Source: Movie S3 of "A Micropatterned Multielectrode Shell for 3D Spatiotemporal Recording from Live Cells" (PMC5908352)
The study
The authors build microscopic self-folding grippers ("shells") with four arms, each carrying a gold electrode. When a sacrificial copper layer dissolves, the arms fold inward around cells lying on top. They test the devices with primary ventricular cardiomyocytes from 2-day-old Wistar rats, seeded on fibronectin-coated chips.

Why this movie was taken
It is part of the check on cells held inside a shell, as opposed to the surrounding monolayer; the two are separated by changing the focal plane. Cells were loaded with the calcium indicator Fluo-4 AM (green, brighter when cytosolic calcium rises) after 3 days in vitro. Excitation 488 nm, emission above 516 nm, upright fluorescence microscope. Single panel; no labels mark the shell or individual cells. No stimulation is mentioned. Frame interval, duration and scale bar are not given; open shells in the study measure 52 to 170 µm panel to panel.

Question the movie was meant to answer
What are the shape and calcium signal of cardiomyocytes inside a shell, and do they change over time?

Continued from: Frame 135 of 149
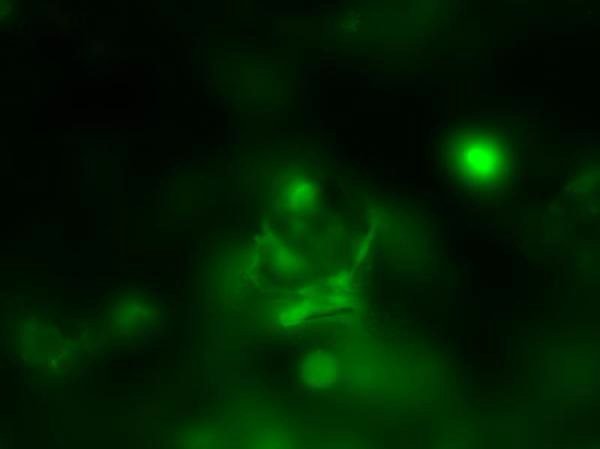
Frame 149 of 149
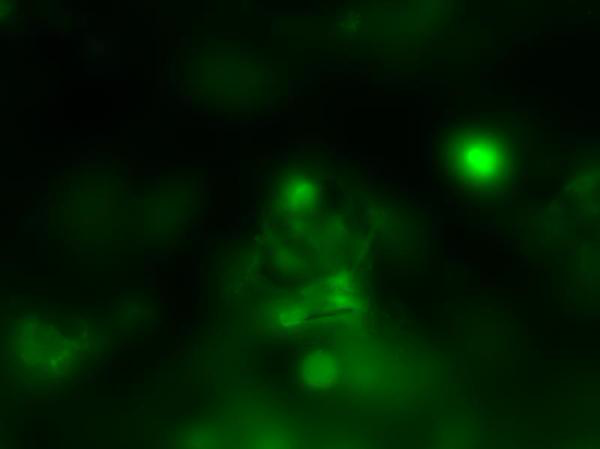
The cardiomyocytes end the movie by restarting on their own local schedules. In the shell's left side, calcium clears from the lower rim and outer band, and by frames 147-149 the gap is darkening again. The brightest enclosed cell is just starting what looks like a fifth release, about 30 frames after its fourth, as Fluo-4 rises there and right of centre. The slit end beside the dimming right strip stays high, while the far end clears and then begins to rise again at the very end.

Outside, the branched process brightens by frames 147-149, again after about 52 frames and again from its lower part. The hazy cell left of the shell is only beginning to rise after about 42, so it cannot be what triggered the process this time; its earlier lead over the cluster now looks more like chance alignment of independent clocks.

Enclosed cells therefore keep cycling calcium, as do those outside, without visible shape change. Slow, asynchronous waves suggest store-driven release rather than coordinated beating, although the missing time scale leaves that unproven.

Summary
The cardiomyocytes, both in the presumed shell and in the monolayer, repeatedly raise and clear cytosolic calcium, each region on its own schedule. Fluo-4 first falls in most cells (frames 1-7), then rises region by region. The brightest enclosed cell fires near frames 28, 58, 88, 119 and 148, every 30 frames or so, but release reaches it from different sides: from the centre first, from its neighbour's rim second, from the centre's upper edge third. The shell's left side fires near frames 12-14, 71 and 128, each wave starting at the upper outer edge and crossing in about 4-5 frames. Material along the slit conducts pulses in either direction. Outside, the left cluster's branched process starts near frames 40, 92 and 145, each time at its lower end. Fronts that advance over several frames suggest regenerative release from internal stores, with SERCA and sodium-calcium exchange probably clearing calcium and store refilling setting the intervals. None of these pathways was tested. Some pulses seem to pass between neighbours, such as from the left cluster into the hazy cell around frames 58-63, but no hand-over repeats reliably. The small round cell stayed nearly steady; the very bright one is saturated and uninformative. No coordinated beat or clear contraction appeared.

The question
Partly. The enclosed cells form a compact, rounded mass with irregular material along a slit and a thin right-hand strip, and its features stay in place to within about 0.5% of its width throughout. Their calcium signal does change, repeatedly and locally: the left side fills around frames 14-21, 71-77 and 128-134, and the brightest cell and centre light up together around frames 58-61, 88-94 and 119-127. Cells outside cycle similarly, so enclosure has not abolished calcium handling. The authors describe these as typical calcium transients, but in their companion monolayer movie the whole field brightens within about one frame on each beat; here neighbours fire many frames apart, both inside and outside the shell. Frame intervals may differ between the movies. Individual cell borders are unclear, the shell's outline is inferred, and Fluo-4 intensity also depends on thickness and dye. Without a time scale or pre-folding recording, beat rate and the shell's effect remain unknown.

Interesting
1. Slow, asynchronous waves where the companion monolayer beats in unison. These could mean store overload, poor coupling, or cardiac fibroblasts in the primary culture making IP3-driven waves. I am confident of the asynchrony, less so of its cause. It is present outside the shell too, so confinement alone does not explain it. Timed imaging with pacing, ryanodine-receptor or IP3-receptor blockers, and later staining for troponin and vimentin would separate these.

2. Local clocks of two kinds. The left side repeats one route about every 57 frames, suggesting a stable release site. The brightest cell keeps its 30-frame interval although it is entered from different sides, suggesting that recovery sets when it can fire; ryanodine receptors are known to become temporarily unresponsive after release (PMC6062622). I am fairly confident of both patterns, though the first rests on three waves. Slowing SERCA should change the intervals if refilling sets them; connexin-43 staining and dye transfer would test coupling.

3. A release that fails. Around frames 52-53 a faint streak appears at the left side's usual starting point and dies without spreading, 18 frames before a full wave starts there. It may mark a site that was active before its neighbours could be recruited. Confidence is moderate, because it is weak and seen once. Faster, confocal imaging of that site would show whether failed releases regularly precede waves.

